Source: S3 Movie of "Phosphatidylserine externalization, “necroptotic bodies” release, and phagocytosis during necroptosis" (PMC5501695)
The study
The authors compare two regulated forms of cell death, apoptosis and necroptosis, in cultured cell lines and mouse macrophages. They use stains for the cell surface and for membrane permeability, with flow cytometry, western blots and live microscopy.

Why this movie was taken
It is one of a set following single U937 cells (human myelomonocytic line) under different treatments; companion movies show untreated cells, TNFα + SMAC mimetic without zVAD, and TSZ plus a RIPK1 inhibitor. Here the cells get TSZ: TNFα, a SMAC mimetic and the pan-caspase inhibitor zVAD, a combination used to induce necroptosis. Annexin V-FITC (green) binds phosphatidylserine, a lipid normally kept on the inner side of the plasma membrane. Propidium iodide (PI, red) does not cross intact membranes and stains DNA and RNA. The frames look like a single field with both colours over a transmitted-light image. Pictures were taken every 15 min on an EVOS FL Auto microscope; no clock or scale bar is visible in the frames supplied, and total duration is not stated.

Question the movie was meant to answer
How does each cell's annexin V and PI staining change over time under this treatment, and how do the two signals relate?

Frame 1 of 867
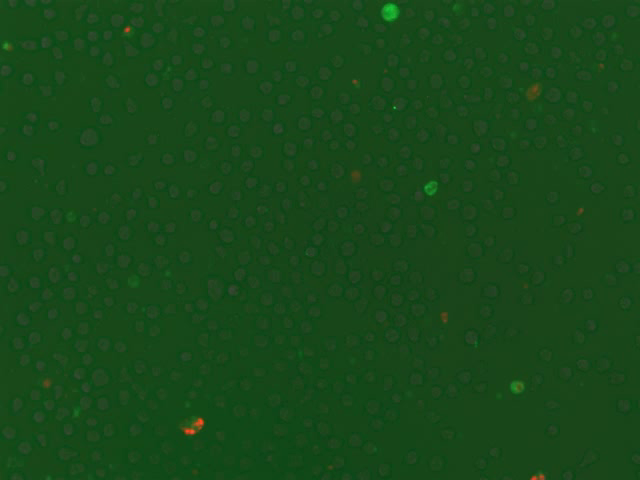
These are U937 cells, human myelomonocytic cells that grow as rounded single cells. In a healthy cell, ATP-driven flippases keep phosphatidylserine on the inner membrane leaflet, so annexin V finds nothing to bind, and the intact membrane keeps PI out. From other work, TNFα engages TNFR1, and the SMAC mimetic depletes cIAPs, freeing RIPK1 to drive death. With zVAD blocking caspase-8, RIPK1 and RIPK3 can assemble and phosphorylate MLKL, which moves to the plasma membrane and permeabilises it. The two stains test the order of events: annexin V could bind exposed phosphatidylserine before PI enters, or both could appear together if rupture merely lets annexin V reach the inner leaflet.

Nearly all cells are still intact and asymmetric: the hundreds of round cells carry neither stain above background. A few bind annexin V strongly with little or no PI, one of them along its rim, while another annexin-positive cell also has some PI inside. One body holds several bright PI clumps, probably condensed nuclear fragments of a cell that died earlier, and smaller PI-positive pieces look like debris. These scattered dead or dying cells are probably background death in the culture, since so few are affected, but one frame cannot show which stain came first.

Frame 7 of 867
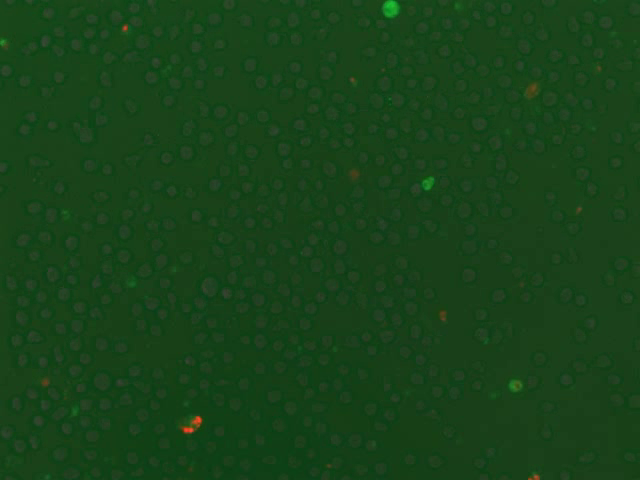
The population has not visibly begun to die: the round U937 cells still exclude PI and bind no annexin V above background, so their membranes remain sealed and asymmetric. This fits a lag after TSZ, during which RIPK1–RIPK3 complexes and phosphorylated MLKL would have to build up before the membrane is affected, though neither stain reports those upstream steps. Many unstained cells shift position slightly and some change outline, which suggests they are still alive.

The cells that were already stained keep their state. The brightest annexin V-positive cell gains no visible PI, so it holds exposed phosphatidylserine behind a membrane that still appears to exclude the dye. The rim-stained cell goes from a ring to a compact, two-lobed form, also without clear PI; it may be blebbing or simply turning over. The clumped PI-positive body is nearly unchanged, supporting the earlier reading of it as a cell that died before the movie began.

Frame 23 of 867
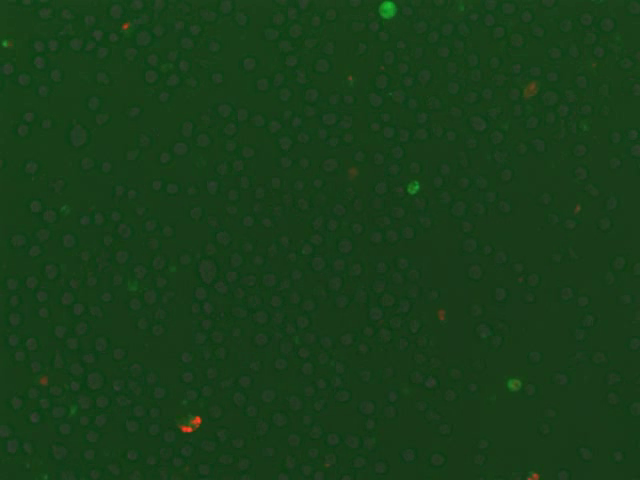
The U937 population is still in the lag before membrane failure. Nearly all cells remain free of both stains, so phosphatidylserine stays on the inner leaflet and PI stays out. Many keep changing position relative to their neighbours, which suggests living cells, though drift in this suspension line could contribute. RIPK1–RIPK3–MLKL signalling may be building up, but neither stain can show it. The lag may also be short so far, because the video seems to hold each 15-min image for several frames.

The early annexin V-positive cells hold their state. The two-lobed cell shifts by about its own width and returns to a compact oval with a brighter rim, without visible PI. This argues against progressive fragmentation and fits rolling or a temporary shape change. The brightest cell also still appears to exclude PI, while the double-stained cell keeps its small PI-positive core within annexin V staining. Since none visibly changes from one state to another, the order of the two signals remains open.

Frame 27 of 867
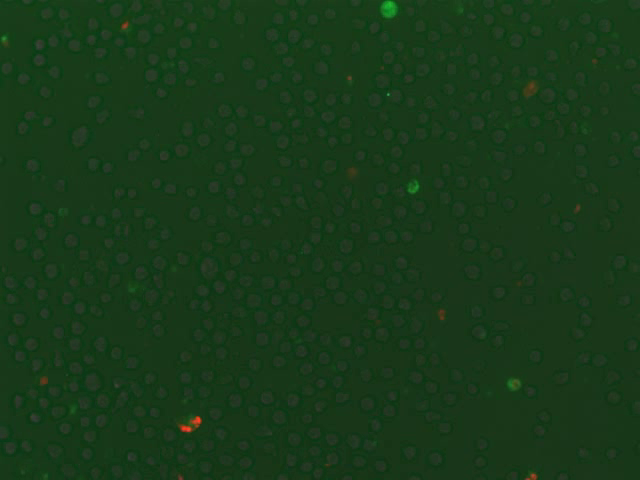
The U937 population is still in its lag phase: no cell can be seen to gain annexin V or PI over this interval, so phosphatidylserine stays hidden and membranes stay sealed across nearly all cells. The slight dimming of annexin V background is field-wide, so it does not report a loss of binding.

The unstained cells move by different amounts and in different directions, and one of the large ones becomes more elongated, while most strongly stained bodies barely move. A common flow would tend to carry both together, so this favours active movement by living cells over the drift raised earlier, although dead cells may simply stick to the dish.

The rim-stained cell now binds annexin V in an open ring, still without visible PI, probably another turn or change of shape. The brightest cell also still excludes PI. Exposed phosphatidylserine therefore persists behind an apparently intact membrane in these early cells, but they probably reflect background death and say little yet about TSZ.

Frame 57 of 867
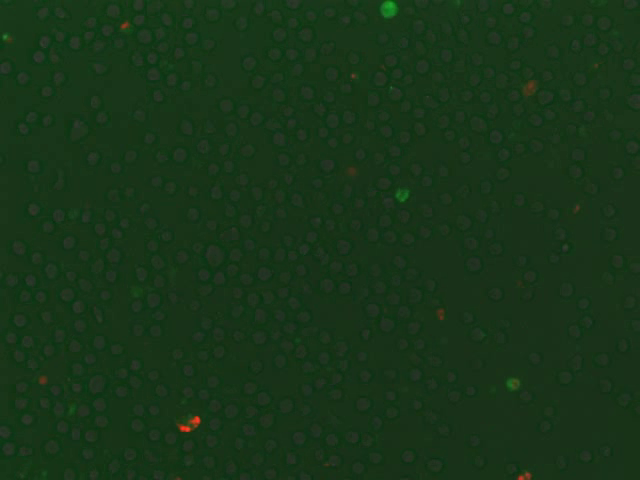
The U937 population is still in its lag: nearly all cells keep phosphatidylserine hidden and PI out, and none clearly switches on either stain. The unstained cells keep rearranging and changing outline while most stained bodies stay put, so the living cells still seem motile under TSZ. Any RIPK1–RIPK3–MLKL signalling has not yet produced membrane damage that these stains can detect.

The rim-stained cell moves gradually by about one cell width, and its annexin V pattern goes from an open ring to a folded, lobed form, still without visible PI. Because it has switched between such forms before without breaking up, rolling or reversible deformation remains likely; neighbours may be pushing it. The brightest annexin V-positive cell still excludes PI, and the double-stained cell gains no obvious PI. Phosphatidylserine exposure can therefore persist in these early cells without prompt PI entry, but whether TSZ-killed cells behave this way remains untested.

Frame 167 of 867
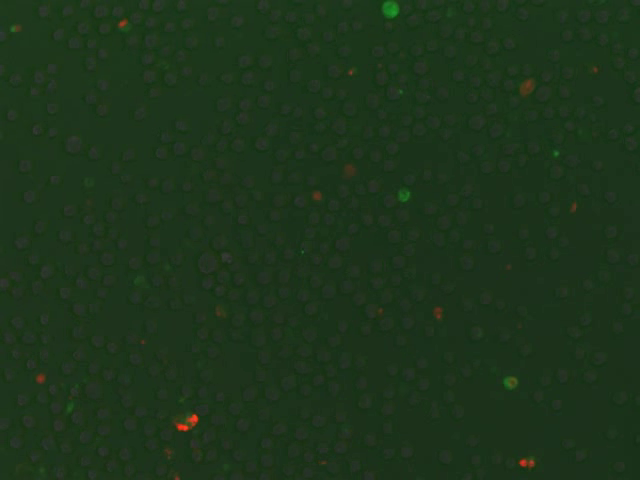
Membrane failure is still rare: nearly all U937 cells keep phosphatidylserine hidden and PI out, so the population remains in its lag after TSZ. One possible new death stands out. Near the centre of the culture, a PI-positive body smaller than its living neighbours appears faintly, then brightens in place, as expected if dye is binding nucleic acid through a newly leaky membrane. No annexin V staining is visible on it beforehand, but its small size leaves open a shrunken cell, or a fragment settling into focus, so it cannot yet establish the order of the signals.

Several fainter PI-positive specks also emerge, but background and older PI-positive bodies shift toward PI together, so a change in image scaling may merely be revealing them. That also makes the slightly clearer PI core of the double-stained cell weak evidence of further entry. The brightest annexin V-positive cell and the rim-stained one, now rounder again, still show no clear PI, so their exposed phosphatidylserine has long outlasted any prompt rupture.

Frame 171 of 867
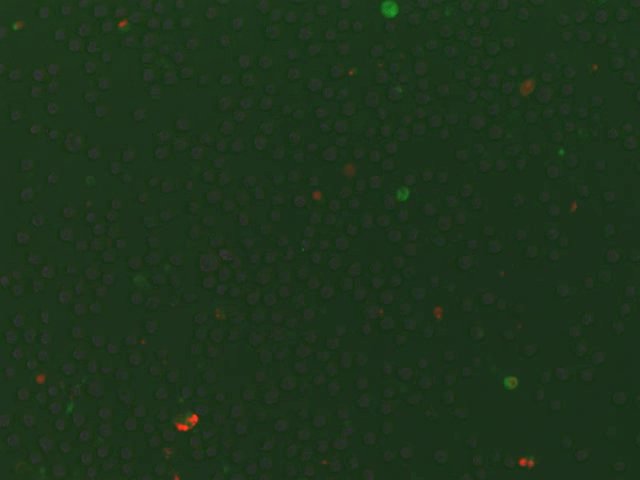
The U937 population stays in its lag after TSZ: no cell clearly gains annexin V or PI, so nearly all membranes remain sealed and asymmetric. Unstained cells keep rearranging, and one beside the large cell left of centre becomes flatter and more elongated, which fits continued motility.

The possible new death near the centre keeps its PI and stays in place while neighbours move. That persistence argues against a fragment briefly drifting into focus, but it still shows no annexin V. A freshly ruptured whole cell should let annexin V reach phosphatidylserine on the inner leaflet, so the body may instead be an exposed nucleus or a remnant with little membrane. It is therefore weak evidence for PI entering first.

The rim-stained cell shifts its annexin V pattern slightly, as it has before, and like the brightest annexin V-positive cell it shows no clear PI. The order of signals in TSZ-killed cells remains open.

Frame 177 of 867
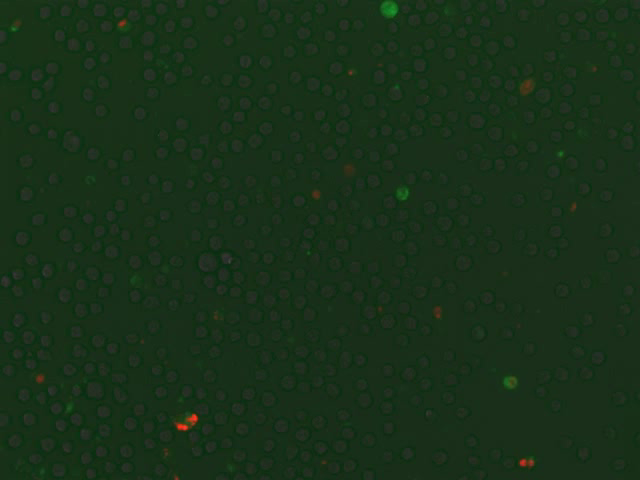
The U937 population remains in its lag after TSZ: no cell clearly gains annexin V or PI, so nearly all membranes stay sealed and keep phosphatidylserine inside. Living cells continue to rearrange, and the flattened cell beside the large one left of centre rounds up again without taking either stain. Its elongation was therefore reversible, as expected of a motile cell rather than one starting to die. Cell outlines look crisper everywhere, which is probably focus or contrast rather than swelling.

PI weakens slightly in many stained bodies at once, including the possible new death near the centre, so this is probably a scaling or focus change, not loss of dye or membrane resealing. It supports the earlier caution about faint PI specks that appeared together. The central body still shows no annexin V, while the brightest annexin V-positive cell and the rim-stained cell still show no clear PI. One unstained-looking cell above the double-stained cell has a faint annexin V tint, too weak and too little changed to count as new exposure.

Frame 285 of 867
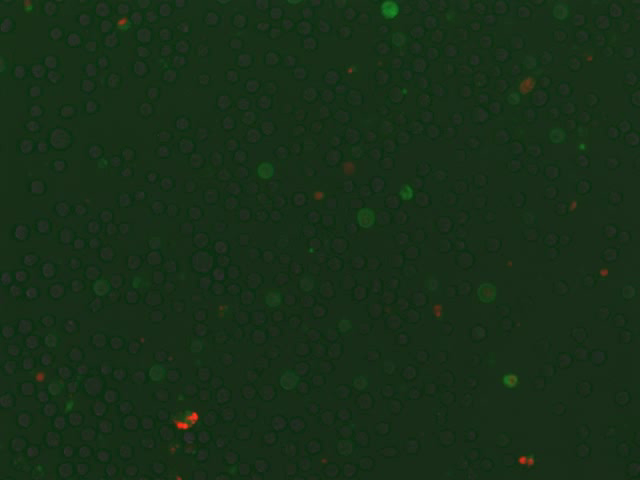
The lag has ended: U937 cells across the culture are now exposing phosphatidylserine while their membranes still largely exclude PI. About two dozen formerly unstained, whole round cells bind annexin V. The first become faintly positive near the centre, then brighten gradually while others join at different times, so each cell seems to cross its death threshold independently. The brightest stay in place as neighbours move, and the two largest appear to swell, as expected in necroptosis.

PI is much smaller than annexin V, so a rupture that let annexin V reach the inner leaflet should also admit PI. Its absence from most of these cells favours true exposure on the outer leaflet before gross permeabilisation. One swollen cell right of centre has a faint PI core, possibly early entry. A small compact body near the right edge instead becomes PI-positive without annexin V, like the earlier one near the centre, so it may be a remnant with little membrane rather than a whole dying cell. With caspases blocked, membrane-bound MLKL probably drives the lipid redistribution, but neither stain shows MLKL or rules out another trigger.

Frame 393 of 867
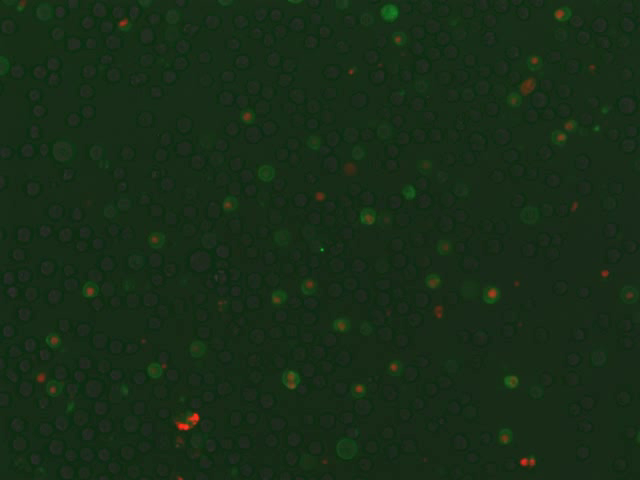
The TSZ-treated U937 cells are now moving from phosphatidylserine exposure to membrane rupture, in that order. The swollen cell right of centre, whose faint core was only a possible sign of entry, fills with PI first. A large annexin V-positive cell below centre keeps PI out for much longer, then takes it up fairly abruptly and looks less distended, as if its swelling partly collapsed when the membrane gave way. Several neighbours follow, and about two dozen cells are now double-stained.

PI gathers in one or two compact cores inside an annexin V-stained outline. It is probably binding the nucleus of a cell that stays whole, unlike the fragments of the older clumped body. The annexin V-only phase varies: one cell near the centre still excludes PI, while others become PI-positive soon after faint annexin V appears. MLKL damage may therefore build up, or be repaired, at different rates. More cells are newly annexin V-positive, but most remain unstained.

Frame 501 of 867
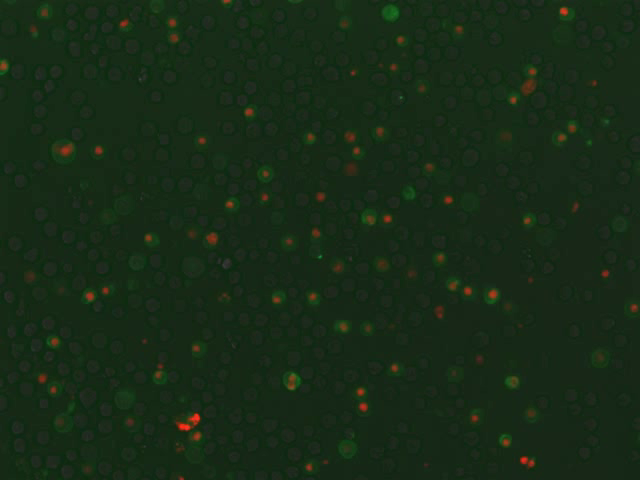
Membrane rupture is spreading through the TSZ-treated U937 culture, and PI-positive bodies roughly double. Phosphatidylserine exposure clearly comes first in about half of the newly ruptured cells that could be traced (22 of 43), typically by one to five hours. The very large cell near the left edge and the one near the centre that had excluded PI are among them. So is a small cell below and right of centre, which held annexin V alone for nearly the whole interval.

Most of the others become clearly annexin V-positive only as, or after, PI enters. These cells fade in transmitted light and often broaden, with at most faint annexin V, and then both stains strengthen. Here annexin V could be reaching the inner leaflet through a failing membrane, so they do not show exposure first. Two broad, faintly annexin V-positive cells right of centre become compact as PI enters, which supports collapse of swollen cells. Ruptured cells keep a compact PI-stained nucleus.

The large annexin V-positive cell near the lower edge narrows by about a fifth before any PI is detectable, then shows a faint PI core at the end. The brightest early cell still excludes PI. A few unstained cells instead break into small bright lobes without either stain, including one beside the largest cell left of centre. This may be apoptosis-like breakdown, but nothing here reports caspase activity.

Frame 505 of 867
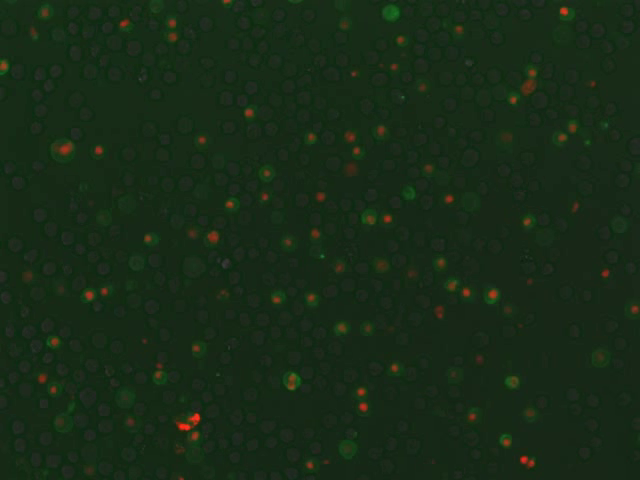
The TSZ-treated U937 culture barely advances over this single 15-min step: no cell gains strong annexin V or PI. This fits death thresholds crossed one cell at a time over hours, rather than a wave that carries neighbours along together. The broad annexin V-positive cell above and to the left of the old clumped body shows a first trace of PI, while the large one near the lower edge keeps its faint PI core without filling further, so the barrier can leak weakly at first. The brightest early cell still excludes PI, so its exposed phosphatidylserine remains uncoupled from rupture.

Ruptured cells keep a compact PI-stained nucleus inside an annexin V-stained outline, so the corpses stay whole and neither fragment nor visibly lose their membrane. Several shift slightly, by less than a cell width, probably nudged by neighbours or loosely attached, while unstained cells keep rearranging.

Two broad, faintly annexin V-positive cells left of centre move a little apart without PI. They may still be motile after exposing phosphatidylserine, but passive pushing would look the same.

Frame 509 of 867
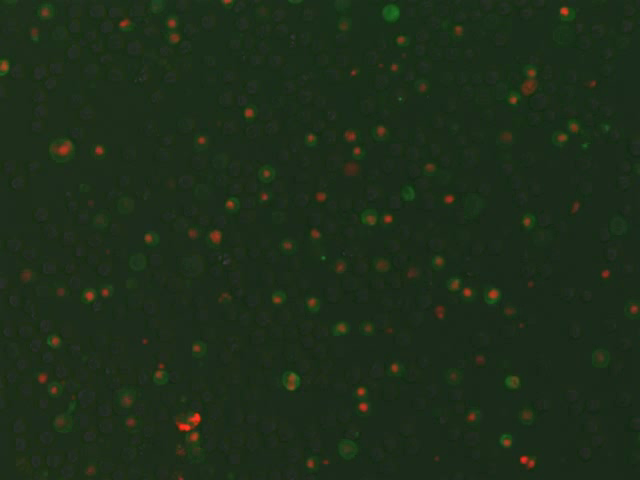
Another U937 cell passes from phosphatidylserine exposure to membrane permeabilisation. The broad annexin V-positive cell above and to the left of the old clumped body had at most a trace of PI, and now has a distinct PI core. Older PI-stained nuclei brighten by only a few per cent, along with a field-wide shift, while this core rises more than threefold, so dye is entering one cell. A faintly annexin V-positive cell near the left edge of the culture also gains PI, but its stain is still weak.

The interval covers one 15-min image, whereas this cell had bound annexin V alone for hours, so PI entry is quick here. That fits membrane damage building up, or being held off by repair, until the barrier fails; in other cells MLKL has to accumulate at the plasma membrane to reach a lytic threshold (PMC7305196). The newly permeable cell still looks broad, so any collapse may lag behind PI entry.

The large annexin V-positive cell near the lower edge still holds only a faint PI core, so its barrier is leaking more slowly, and the brightest early one still excludes PI. Unstained cells look fainter everywhere because transmitted-light contrast drops, not because they are lost.

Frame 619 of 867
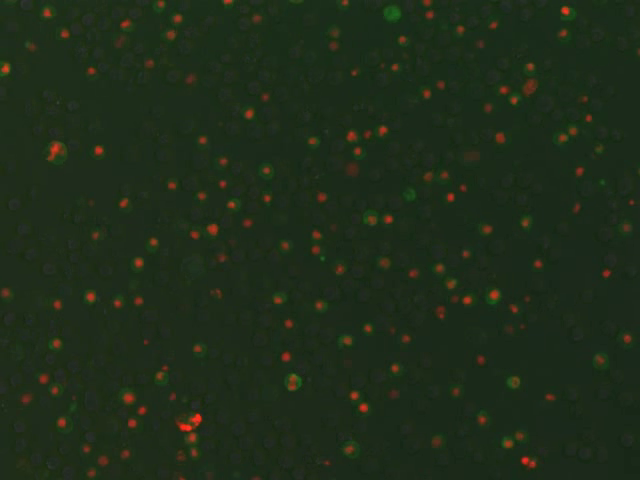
Membrane rupture continues to spread cell by cell, and several U937 cells that had exposed phosphatidylserine now lose their barrier. The large annexin V-positive cell near the lower edge, which had only a faint PI core, fills over about five hours while its outline changes little, so its lesions probably start small. An annexin V-ringed cell left of centre fails faster: weak PI appears as its outline contracts, then the stain concentrates in a bright nucleus. Collapse and PI entry thus need not keep step, though both fit MLKL damage outrunning membrane repair.

Most other cells gain a PI-stained nucleus with little visible annexin V beforehand; only about a quarter of those traced (12 of 53) are clearly positive first. Established corpses keep about 95% of their annexin V over the interval, so bleaching of bound stain cannot explain this. Exposure may be brief or weak, or free annexin V may be running low. These cells neither confirm nor refute the exposure-first order.

The brightest early annexin V-positive cell still excludes PI, as does a broad, faint one left of centre, so exposure alone does not force prompt rupture. Unstained cells remain, though low transmitted-light contrast makes them hard to see.

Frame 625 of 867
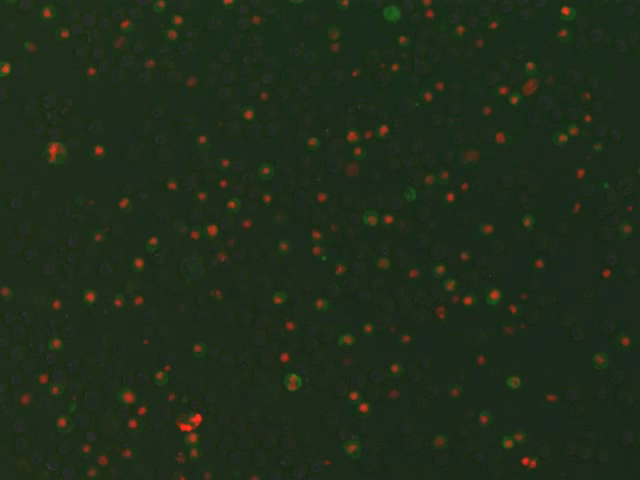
The TSZ-treated culture barely advances over this short interval: no U937 cell clearly passes from phosphatidylserine exposure alone to double staining. Pauses like this are expected if each cell fails on its own schedule rather than being set off by its neighbours. The brightest early annexin V-positive cell, a small one right of centre and the broad, faint one left of centre still show no clear PI, so exposed phosphatidylserine continues to coexist with an intact barrier.

The broad, diffuse body above and to the right of centre gains a little PI while most older nuclei barely brighten. This may be slow dye entry, but the body is blurred, so settling into focus is also possible. The large ruptured cell near the left edge keeps both its PI and its annexin V while its PI-stained contents change shape. It is probably turning over or rearranging inside, with no sign that it is losing membrane. Most corpses remain whole, and unstained cells still shift between them.

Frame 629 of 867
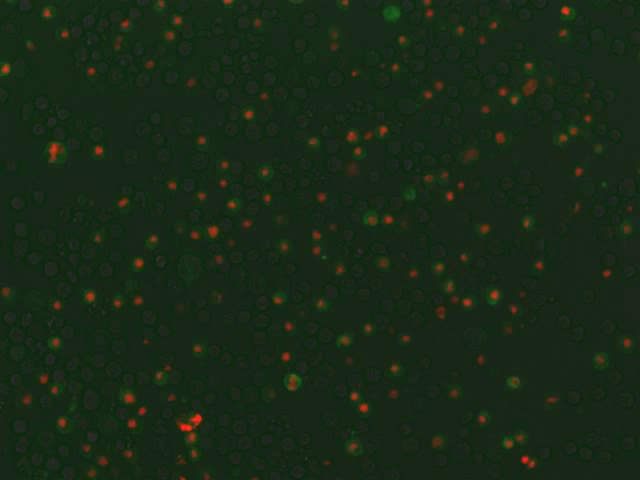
One more U937 cell begins to fail: beside the two-cored corpse below centre, a cell with at most a faint annexin V haze now shows an annexin V outline and a small PI core. Both stains become clear within one 15-min image, so exposure can precede permeabilisation only by a faint or brief phase here. Older nuclei dim slightly at the same moment, so rescaling does not explain the new PI. No other cell gains much of either stain.

Transmitted-light contrast recovers, revealing many round, unstained cells between the corpses. A large share of the population therefore still keeps phosphatidylserine hidden and PI out. Why these cells survive is unknown; they may have less RIPK3 or MLKL, or simply be slower to reach the threshold.

The broad, faintly annexin V-positive cell left of centre now shows a full, rounded outline without a PI core, consistent with a swollen cell whose barrier still holds. The brightest early annexin V-positive cell also still excludes PI. A few ruptured cells near the lower edge show weaker or more diffuse PI, but with focus changing too, this is not good evidence of nuclear breakdown. Most corpses keep one compact PI-stained nucleus.

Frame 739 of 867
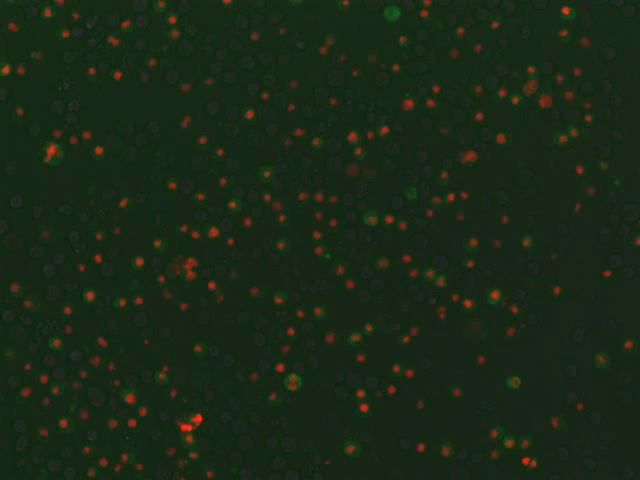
Membrane rupture resumes and spreads, with many more U937 cells gaining a PI-stained nucleus across the culture. The broad, faintly annexin V-positive cell left of centre finally fails. Its barrier holds at first, then several PI-stained bodies appear within its former outline and persist. It is another case of exposure before rupture, after an annexin V-only phase of many hours. Its several bodies could be the nuclei of a multinucleate giant cell, a lobed nucleus or nuclear fragments.

Most new deaths look different: unstained cells, including a large one near the upper right, show faint PI that then brightens, with little annexin V before or after. Exposure and rupture may nearly coincide in these late deaths. Established corpses lose only about a tenth of their annexin V over the interval, so bleaching of bound stain is not the reason, but a shortage of free annexin V could still hide an exposure phase, and the order stays unresolved for them.

The diffuse body above and right of centre becomes brighter and more compact, though slow dye entry and settling both remain possible. The brightest early annexin V-positive cell still excludes PI, and some cells remain unstained.

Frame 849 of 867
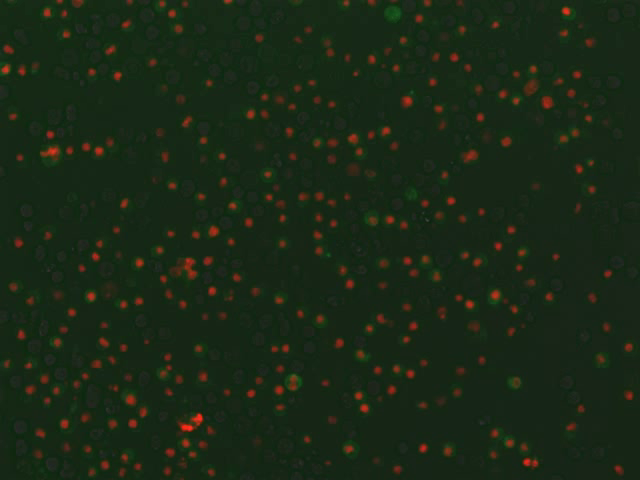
Necroptotic rupture keeps spreading through the TSZ-treated culture, one U937 cell at a time. One large, faintly annexin V-positive cell right of and below centre gives another exposure-first case. Its diffuse PI strengthens slowly, then condenses into a smaller body with annexin V off to one side. This gradual entry contrasts with the abrupt filling seen in others, and could mean that membrane lesions start small or are partly repaired before the barrier collapses, though settling into focus could add to it.

Most new deaths again begin as faint PI that brightens into a compact nucleus with little annexin V, so their signal order stays unresolved. Established corpses mostly keep one PI-stained nucleus and do not break up. The large ruptured cell near the left edge rearranges its PI-stained contents, probably by turning over.

The brightest early annexin V-positive cell and the small one right of centre still show no clear PI, so exposure need not lead to prompt rupture. Some unstained cells also persist, showing that even late in the movie the response is incomplete.

